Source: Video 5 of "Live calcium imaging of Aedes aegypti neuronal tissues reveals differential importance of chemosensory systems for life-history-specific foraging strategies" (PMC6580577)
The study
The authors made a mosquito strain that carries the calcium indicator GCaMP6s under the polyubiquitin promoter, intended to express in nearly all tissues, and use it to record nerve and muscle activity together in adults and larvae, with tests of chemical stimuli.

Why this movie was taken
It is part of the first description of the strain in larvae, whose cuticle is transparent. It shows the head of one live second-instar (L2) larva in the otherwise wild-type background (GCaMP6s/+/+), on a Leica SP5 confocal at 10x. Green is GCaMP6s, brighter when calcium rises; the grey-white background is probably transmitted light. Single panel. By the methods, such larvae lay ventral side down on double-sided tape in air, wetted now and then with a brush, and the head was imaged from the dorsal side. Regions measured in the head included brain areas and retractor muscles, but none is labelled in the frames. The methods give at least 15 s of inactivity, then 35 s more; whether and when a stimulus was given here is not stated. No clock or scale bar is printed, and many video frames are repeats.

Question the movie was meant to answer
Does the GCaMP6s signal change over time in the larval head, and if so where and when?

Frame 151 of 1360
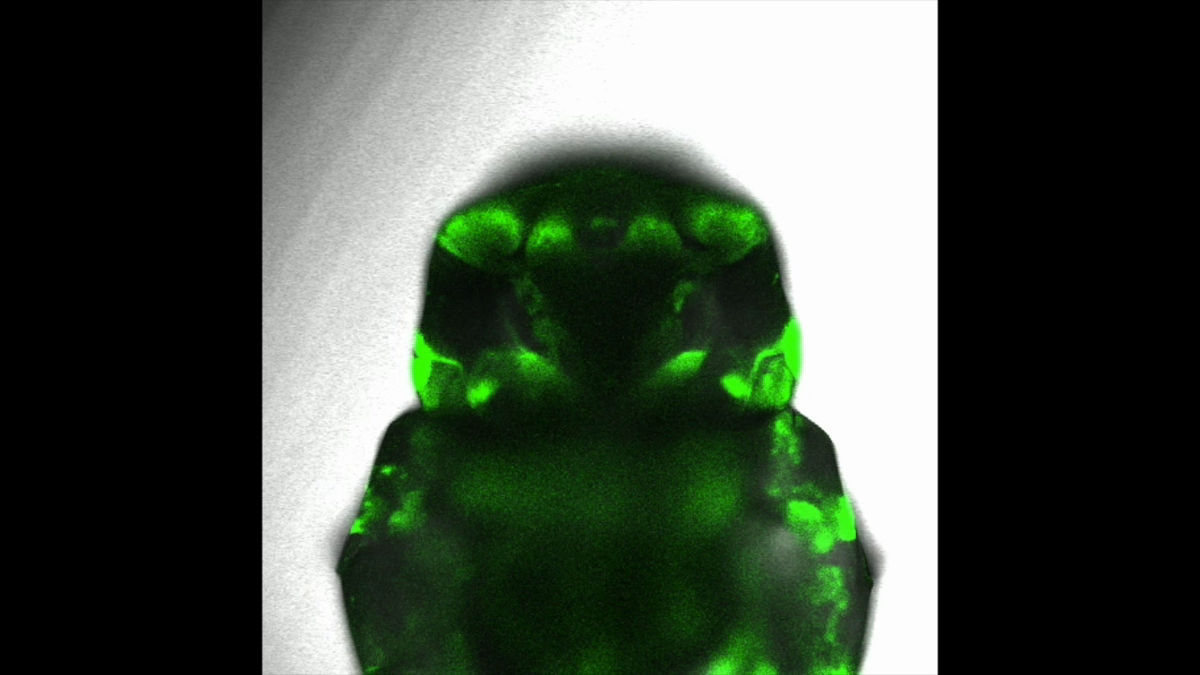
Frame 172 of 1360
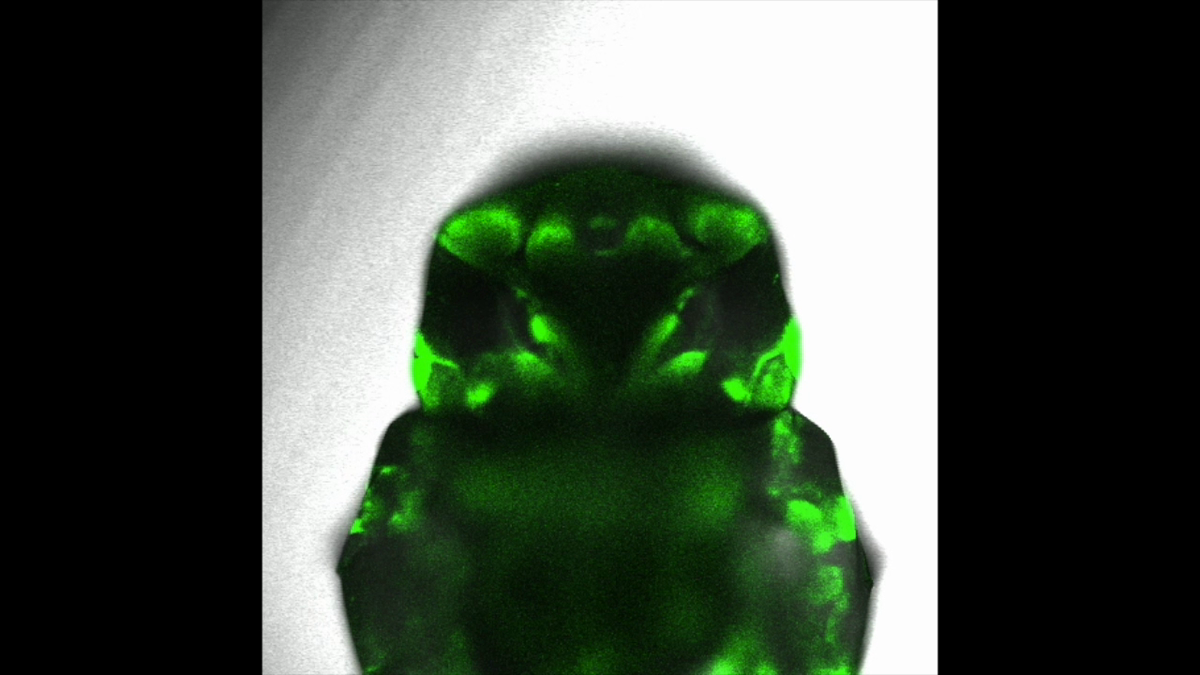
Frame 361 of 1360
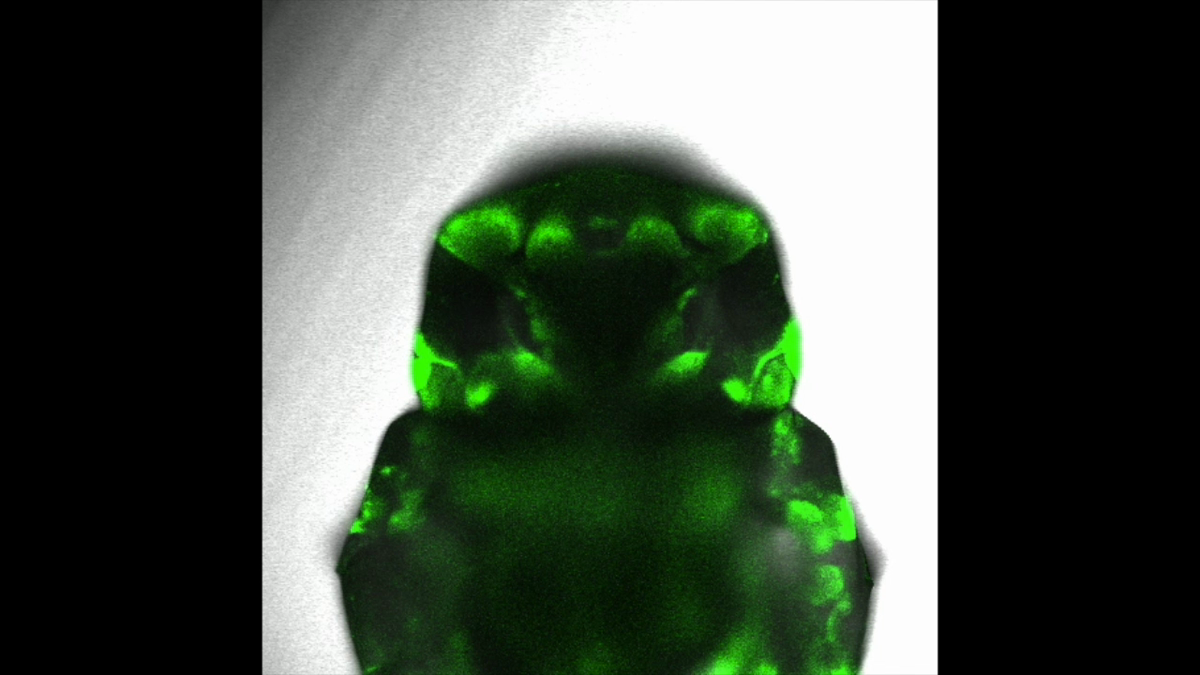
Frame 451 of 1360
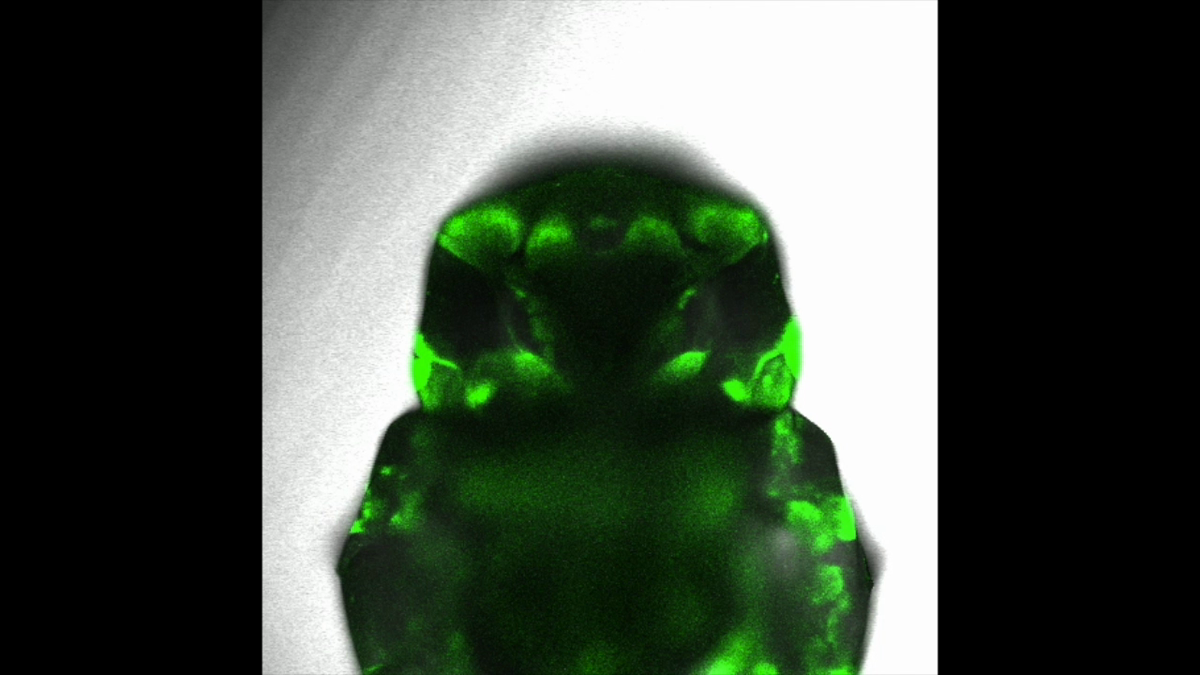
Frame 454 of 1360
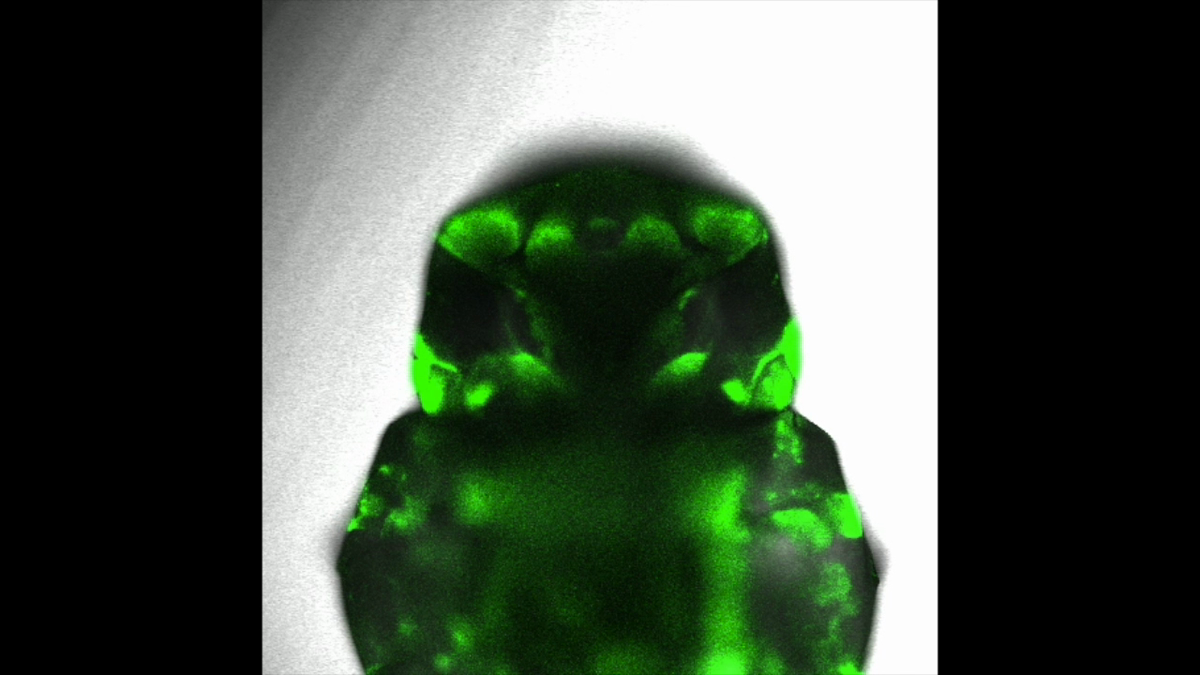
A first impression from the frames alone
Mid-head pair fires at one repeated interval in both early and late bouts, once the first event is dated by its movement. The summary dates the first transient from its calcium signal (by 172). At 151, however, the strands already broaden and loosen as they do in the contraction scans near 922 and 1015. If 151 is the first contraction, the onsets are 151, 244, 829, 922, 1015 and 1204. The gaps are 93, about 585, 93, 93 and 189 frames, so the early pair shares the late bout's interval of about four scans and the last gap is about double it. The long gap is about 25 scans, not a multiple of four, so a clock running silently through the large bout is not favoured. A reset or restarted oscillator fits better. Similar strength and strict left-right pairing suggest all-or-none bursts from a shared pattern generator, perhaps for swallowing or mouthpart movement. Six events and coarse scanning keep this provisional.

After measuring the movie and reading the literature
Paired larval head muscles twitch, often six seconds apart
In one live mosquito larva, a left-right pair of muscles in the middle of the head fired six brief calcium pulses; three of the five gaps between them were about six seconds (one before and two after a large whole-head response), one was about twelve and one about 39, which is too few to show an internal clock.

What cannot be tested comes first. A preferred period needs many intervals from several larvae; this file gives five intervals from one, and no other movie of the paper can add to it.

A pair of oblique muscles forming a V in the middle of the larval head brightens six times across 59 distinct scans. In 6 of 6 events left and right rise together, then fade with a time constant of about 1.8 scans. In 4 of 6 a scan catches the contraction itself, with the bellies pulled toward the midline.

The first reader moved the first event one scan earlier, to frame 151, because the front strands looked loosened. That likeness is partial: strands resemble later contractions, but the front masses are still, the bellies barely shift, and the rear corners move far more than in the five later events. The redating probably holds for a better reason. A confocal scan is drawn line by line. In scan 7 the upper rows are unchanged, movement starts near row 275, and calcium in both V limbs rises, not perfectly smoothly, from about 2% to 24% of the next scan's rise down the frame. If the raster runs top to bottom, the beam was crossing the head as the event began.

Onsets are then scans 7, 11, 36, 40, 44 and 52. Three of five gaps are nominally four scans, bounded at 3.2-3.9, 3.3-4.7 and 3.3-4.7; the last is 7.3-8.7. An interval of about 3.8-4.1 scans fits both bouts, close to 6 s if the paper's 0.645 frames per second applies. A simple irregular model gives three equal gaps about 8% of the time, by a test framed after the fact.

The reader's further inference fails. The 25-scan silence was said to argue against a clock running silently. No strict clock fits at zero tolerance, but with 0.1-scan tolerance periods of 4.02-4.04 scans pass all six windows. Most arbitrary silences would also pass, so neither persistence nor reset is favoured. All-or-none strength, a pattern generator and a swallowing role are untested.

The paper's text reports calcium changes in the medial retractors and cites this movie but gives no interval. The figure of this experiment, S1E, could be read only as a legend. Bilateral rhythmic drive to feeding muscles is known in Drosophila larvae. What remains new is the timing of six pulses in one mosquito larva.

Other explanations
Timing rivals (1-3 are alternatives):
1. Irregular twitches with a refractory period, looking regular through coarse sampling (8.3% and 1.7% above). About 0.55.
2. One unbroken clock running through the large event. The reader rejected it because 25 is not a multiple of 4; that reasoning fails. Periods 4.02-4.04 scans with beats 0, 1, 7, 8, 9, 11 pass all six onset windows with 0.1-scan tolerance, though none pass at zero tolerance. The test is weak: 26% of arbitrary long gaps pass at zero tolerance, 87% at 0.1, 100% at 0.2. About 0.15.
3. Reset or restarted oscillator. Compatible; no measurement favours it over 2. About 0.25.

Rivals about the events:
4. Frame 151 is another movement and the first V contraction starts between scans 7 and 8. For: rear-corner motion, still front masses, bellies barely shifted. Against: calcium ramp in both V limbs in scan 7. About 0.2; the first gap would be nearer three scans.
5. Focus or motion artefact. About 0.02: slow decay at stable shape after each pulse.
6. All-or-none strength: net first-clean amplitudes range 14.2-20.7 and depend on sampling phase. Compatible, not shown.

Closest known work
PMC4529123 (passages opened): in Drosophila larvae, motor neurons for pharyngeal pumping, mouth hooks and head tilting are rhythmic, generated in the subesophageal zone; left and right antennal-nerve patterns are synchronous with dilator muscle responses. Same: bilaterally synchronous head-muscle drive in a fly larva, with repeated bursts. Differs: species, reduced preparations with nerve recording and calcium imaging, identified muscles and a demonstrated generator. Left as new: only the timing of six pulses of one head-muscle pair in one intact Aedes larva; no generator is shown.
PMC6580577 (source, opened): same movie, dF/F only in the text.
PMC9661258 (not opened, listed): high-speed filming of prey capture by predatory mosquito larvae.
PMC6892055 (not opened, listed): Aedes larval search behaviour.
No paper on intervals of head-muscle calcium in mosquito larvae was found; these search only open titles and abstracts.

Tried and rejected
Template fits of event times from calcium alone: the first onset moves between scans 6.35 and 7.0, the first gap 3.76-4.23, the late gaps 3.6-5.0, depending on equal or free amplitude and on which scans are used. The earliest of these, 6.35, conflicts with the near-absence of V calcium in scan 7's upper rows. They were not relied on; row-order bounds were used.
Matching tails to date the first event assumes equal amplitude; not relied on.
Wide row-band sums for scan 7 were erratic; regression on central V columns was cleaner.
A silent V beat at scan 48 was looked for and not found.
The whole-larva head trace gave no V pulses, but had no visible V as positive control, so it counts neither way.

